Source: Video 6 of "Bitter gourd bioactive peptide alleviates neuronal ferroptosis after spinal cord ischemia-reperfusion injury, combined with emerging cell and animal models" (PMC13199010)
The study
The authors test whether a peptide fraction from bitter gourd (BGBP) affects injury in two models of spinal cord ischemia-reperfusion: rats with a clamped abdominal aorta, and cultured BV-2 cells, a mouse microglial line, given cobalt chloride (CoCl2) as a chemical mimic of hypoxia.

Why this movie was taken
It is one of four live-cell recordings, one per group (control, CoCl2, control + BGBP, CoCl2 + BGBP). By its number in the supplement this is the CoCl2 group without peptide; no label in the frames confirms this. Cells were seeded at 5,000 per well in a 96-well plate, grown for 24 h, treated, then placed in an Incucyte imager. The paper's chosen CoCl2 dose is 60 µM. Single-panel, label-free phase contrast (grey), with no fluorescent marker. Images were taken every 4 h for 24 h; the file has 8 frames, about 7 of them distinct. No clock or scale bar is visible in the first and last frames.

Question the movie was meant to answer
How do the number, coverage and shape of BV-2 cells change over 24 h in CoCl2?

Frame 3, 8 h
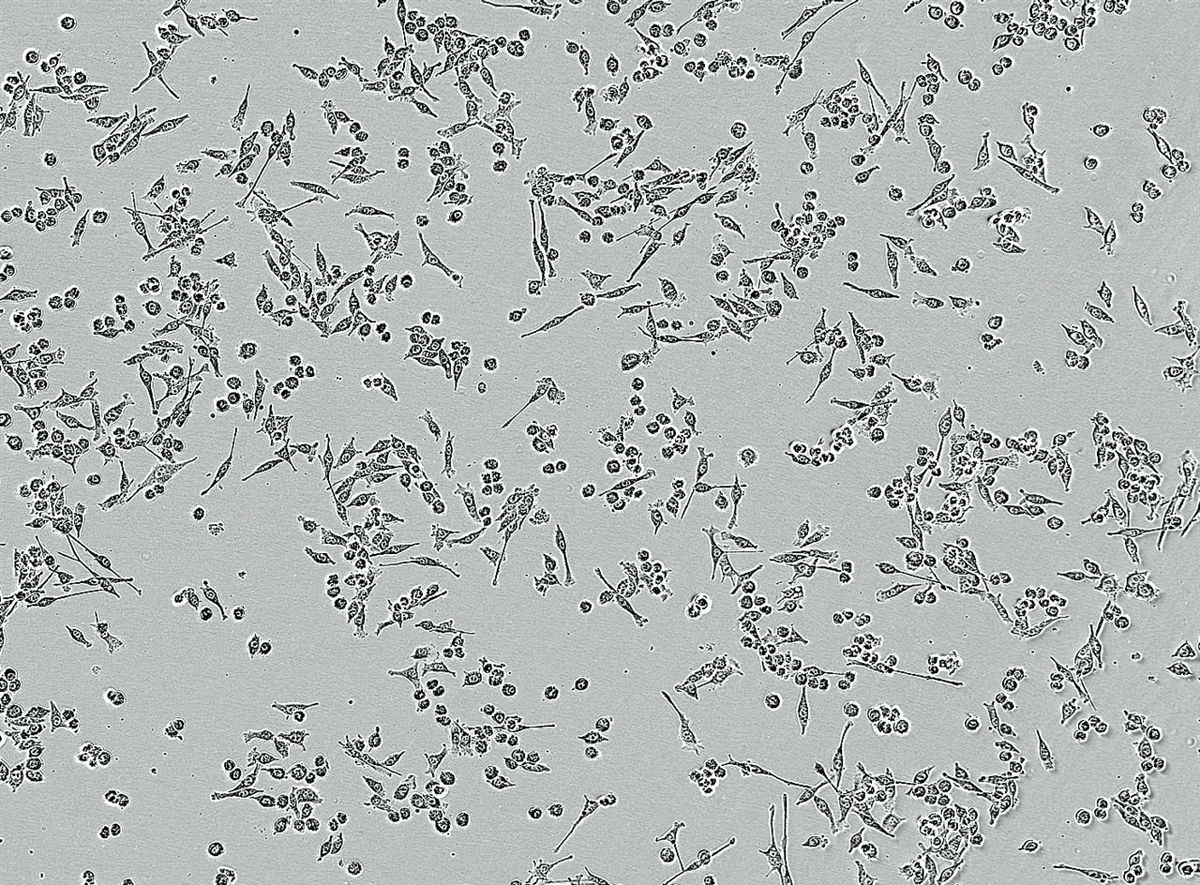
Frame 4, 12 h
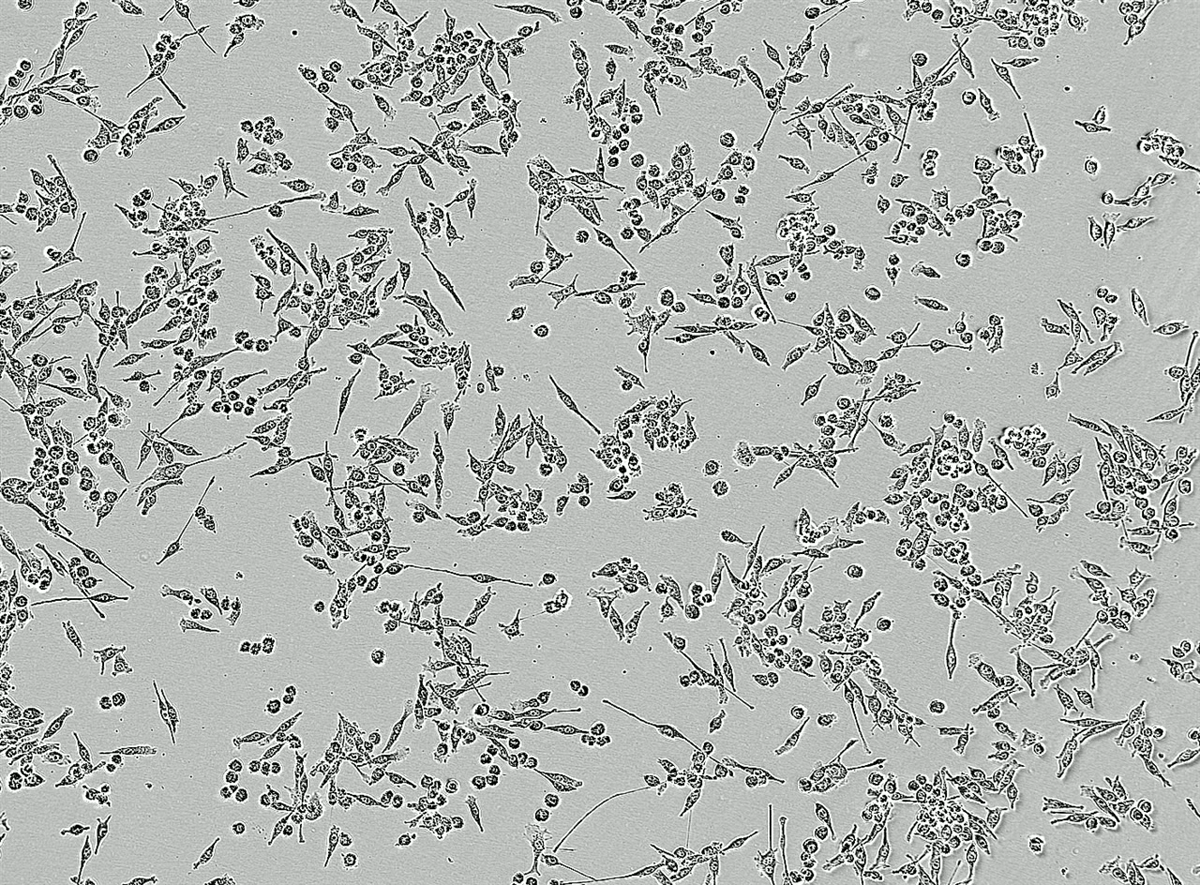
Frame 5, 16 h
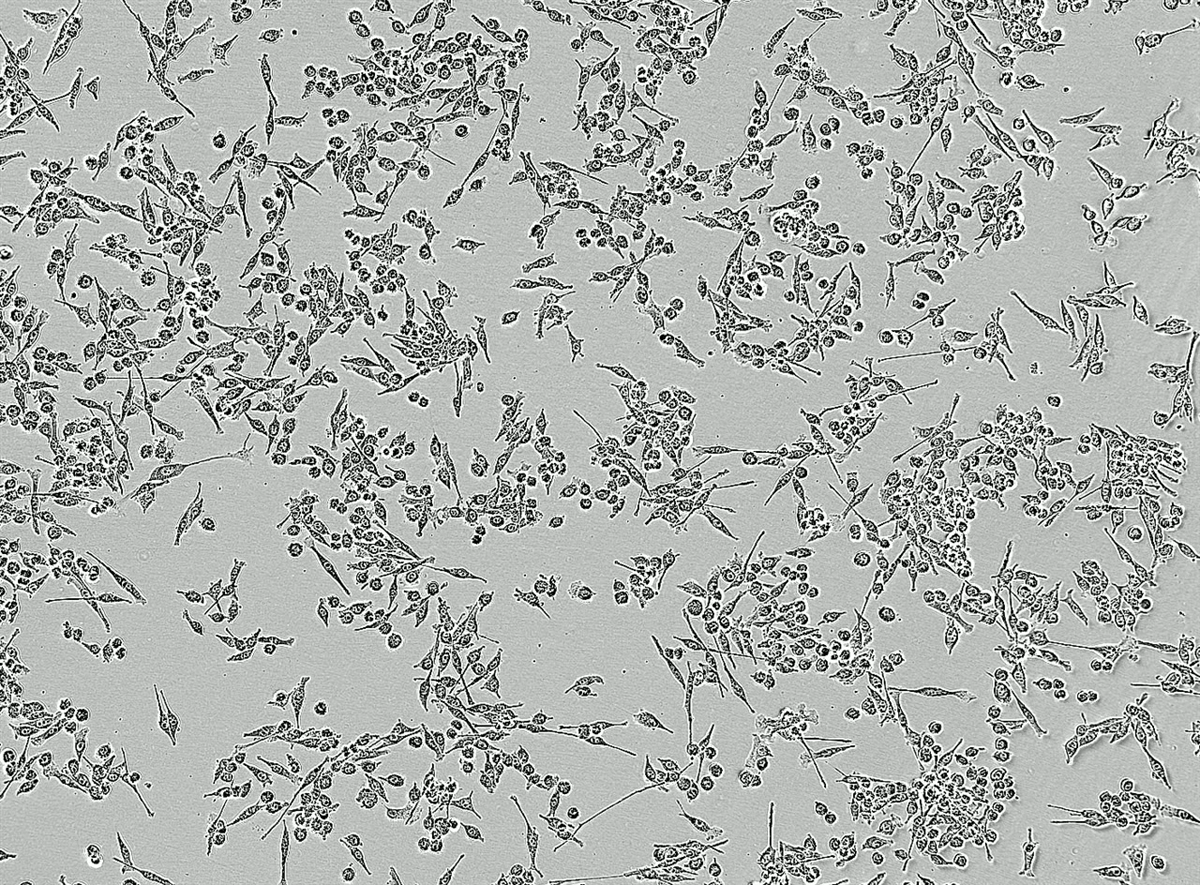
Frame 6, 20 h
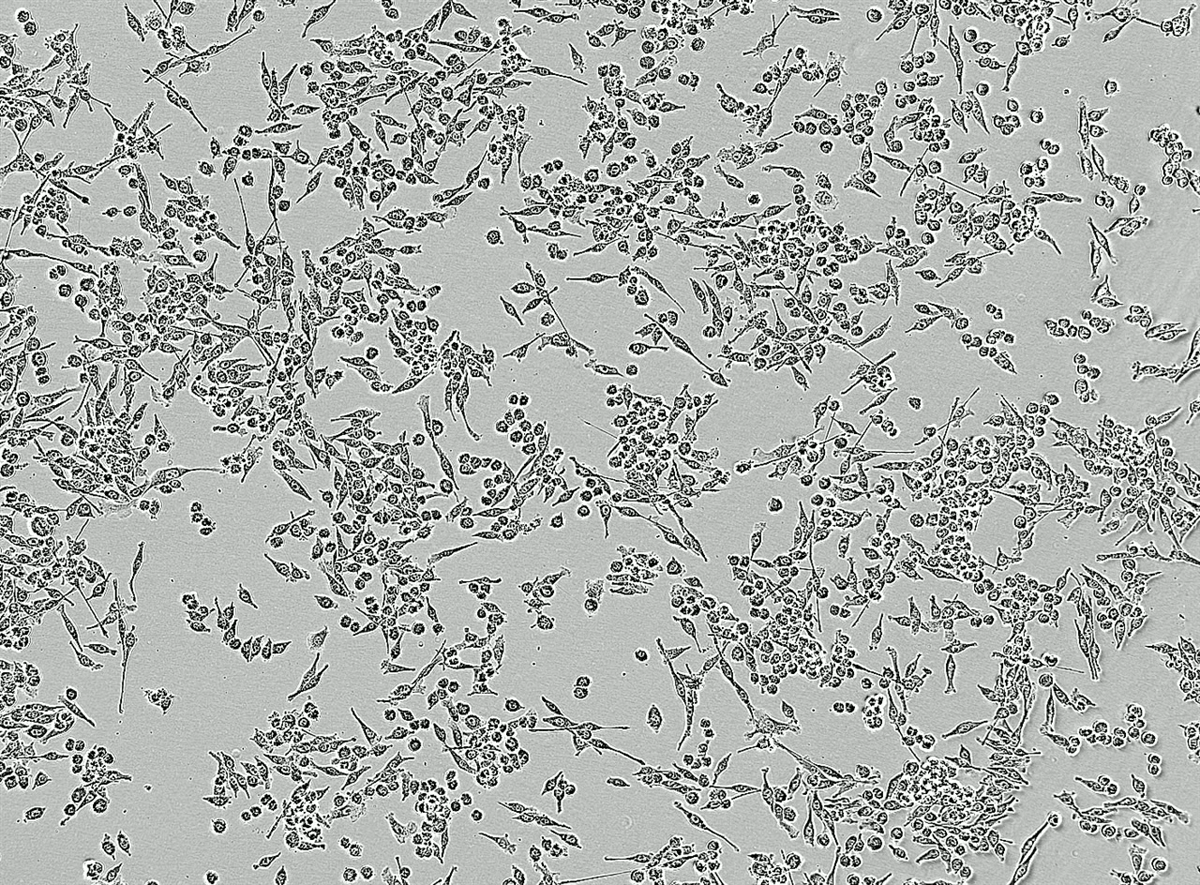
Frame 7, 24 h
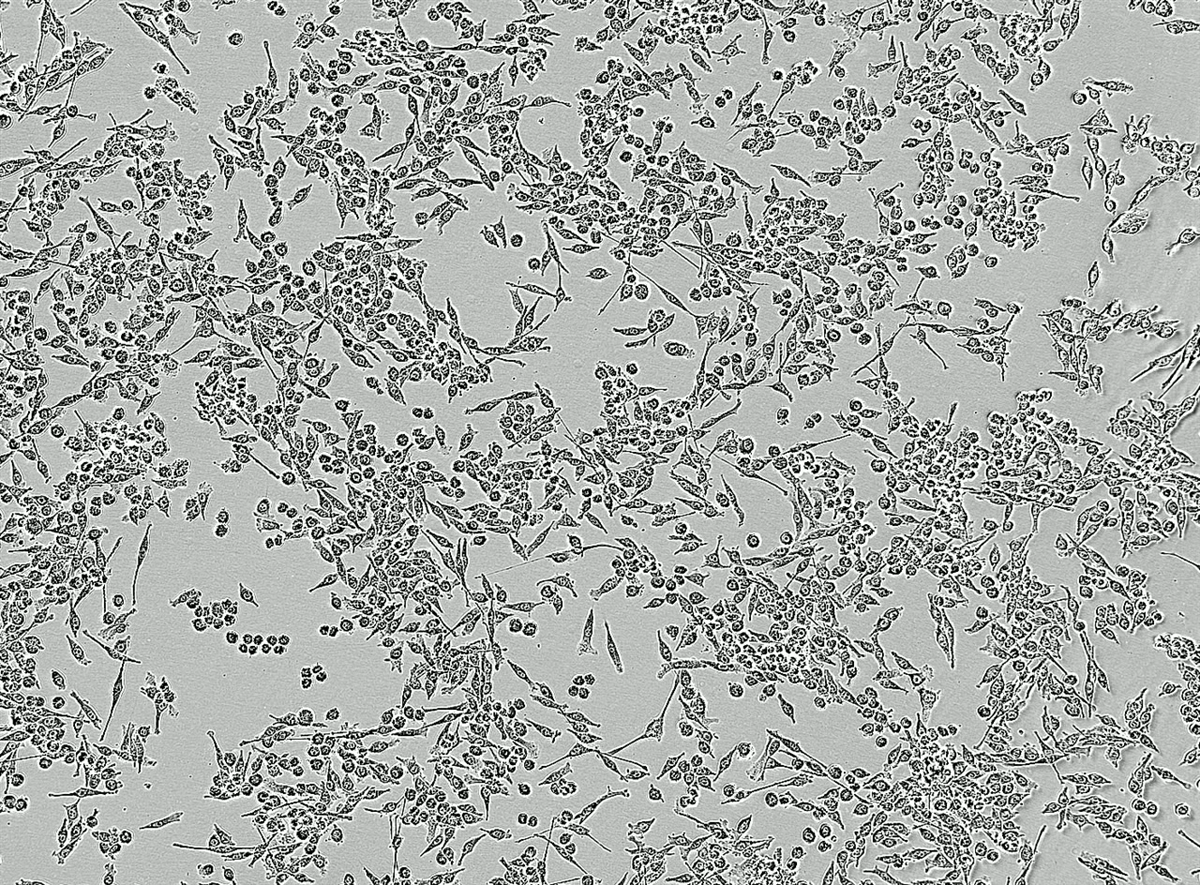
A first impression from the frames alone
Neighbouring spindle cells appear to divide within the same 4 h window, leaving matched pairs. Seen: four spindle cells in a row at 20 h are replaced at 24 h by eight small round cells in four tight pairs, while the adjacent round cell stays single. A nearby spindle pair becomes four round cells and a lone spindle is unchanged. Inference: with a population doubling of about 15-17 h, four of four neighbours dividing within 4 h suggests local synchrony, most simply because they are sisters or cousins from one recent founder. Contact-dependent timing is a less likely alternative. It also suggests that the round form here marks recently divided cells, so roundness scores in this assay would partly report the cell cycle rather than activation or injury. The patch was noticed because it was striking, so chance synchrony is not excluded.

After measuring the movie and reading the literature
Four neighbouring microglia divided within four hours
In one gap in the culture, four of four spindle-shaped microglia standing in a row were replaced within four hours by eight half-sized round cells, best read as four divisions, but whether their shared timing reflects kinship or chance could not be settled, and a small unselected sample gave kinship no support.

The deciding test, lineage tracking every few minutes, cannot be run on frames 4 h apart. An unselected test that could be run went against the proposed cause: of six usable isolated pairs, none became four cells in 4 h, while four became three and two stayed two. The sample is tiny, kinship is unknown and some gains may be arrivals.

The observation itself holds in one patch of one movie. At 20 h four spindle-shaped microglia stand side by side; at 24 h eight small round cells occupy the place in a zigzag. The frames are distinct images with a shift of about 2 px. Total area is 686 px before and 740 px after, so number doubles while size halves, as division requires and migration would not. Two further spindles become four round cells and one more cell appears to become a pair; a round neighbour and two lone spindles do not divide. The cluster above goes from about eight to about twelve by eye. Sister pairs within the zigzag cannot be read with certainty.

Why together? Earlier frames show two touching cells at this spot until 8 h and about four at 12 h, suggesting a small clone doubling twice. But six cells are there at 16 h, so descent is inferred, not shown. Chance is a serious rival: independent division at the rate implied by growth gives at least one such foursome in sparse areas with probability 0.31-0.46, and the patch was chosen because it was striking. Apparent clustering of tight pairs at 24 h lost significance once the patch was removed (p = 0.18 and 0.10). No tracked repeat was found in the two other cell movies, a weak negative. I put kinship and chance level at about 45% each. Contact-dependent timing is untested.

The shape claim should be narrowed. The row's eight cells are small and round, but one round cell stays undivided, and only 392 of 1,249 compact cells at 24 h lie in small tight pairs. Roundness is not a marker of recent division here.

The source passages, Figs 1 and 3 and the supplement report growth, viability and end-point images only. The treatment label is unsafe, since file Video_5 is a rat although S5 is listed as control cells; nothing here bears on cobalt. Correlated timing among relatives is established in other mammalian cells. This leaves one ordinary, unsettled example in BV-2 cells.

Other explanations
1. Chance plus selection of a striking patch, about 45%. FOR: independent division at 17-20% per 4 h gives at least one sparse 4-of-4 neighbour group with probability 0.31-0.46 in one interval; the patch was chosen by eye. AGAINST: the apparent earlier doubling at the same spot and the gain of about 11 on 18 cells across the patch, though this is the selected patch. With sister coupling 0.5 the probability is 0.72-0.86, but that assumes part of the kin explanation. The simulation uses over-split objects, so it is approximate.
2. Contact or local environment, about 5%. Untested. The touching round cell did not divide, but the upper cluster also gained about half its number, so a local effect is not excluded.
3. Arrival of eight cells and departure of four, about 3%. Cells move tens of px per frame, but area conservation and equal half size argue against.
4. Rounding or fragmentation from death, about 2%. Products are intact, similar in size and without debris.
5. Splice, drift or repeated frame: excluded for frames 6-7.
(3 and 4 compete with division; 1 and 2 with kinship as the cause of timing.)
Roundness as a mark of recent division: not supported as stated. The 8 cells of the row are small and round, but 1 of 1 round neighbour stays undivided across the interval, and only 392 of 1,249 compact cells at 24 h (patch excluded) and 148 of 517 at 0 h lie in small tight pairs (segmentation-limited).

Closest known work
Nearest opened: PMC7018508. Cycle lengths of sisters, first cousins and second cousins are correlated in neuroblastoma and mouse embryonic stem cells, not explained by spatial inhomogeneity. Same principle; there, real lineage trees from 6 min frames; here, 4 h stills, BV-2 cells and no lineage.
PMC6303304 (opened): leukaemia cells in micro-trenches; sister cycle lengths r = 0.85, mean difference 2.3 h on a 19.7 h cycle, so sisters sharing a 4 h window is expected.
PMC9822260 and PMC6564046 (not opened; seen): inherited cell-cycle factors.
Searches for BV-2 division, lineage or shape-by-cycle data gave no direct match. What is left as new is only one unsettled example in BV-2 cells.

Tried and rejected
Against the reading: 0 of 6 usable unselected isolated pairs went from two to four, and 4 of 6 went from two to three. The pair at this very spot that became about four between 8 and 12 h was not in that sample, because another cell lay within the 42 px isolation radius; so the sample is strict and small.
Field-wide clustering of tight round pairs: p = 0.002 at 24 h in this movie was circular; patch excluded p = 0.18, compact only p = 0.10. Other frames retested: 0 h p = 0.068 / 0.44, 16 h p = 0.030 / 0.045, 20 h p = 0.030 / 0.12 (all cells / compact only), uncorrected for multiple tests. Files 7 and 8: local p below 0.05 in 1 of 14 frames (file 8, 0 h, p = 0.028).
Search for groups rich in pairs: six in this movie including the patch, one in file 7, none in file 8; the six I saw with their preceding frame showed no clear spindle-to-pairs conversion. Density and segmentation differ, so groups are not compared.
Two early segmentations merged or dropped cells and were discarded.

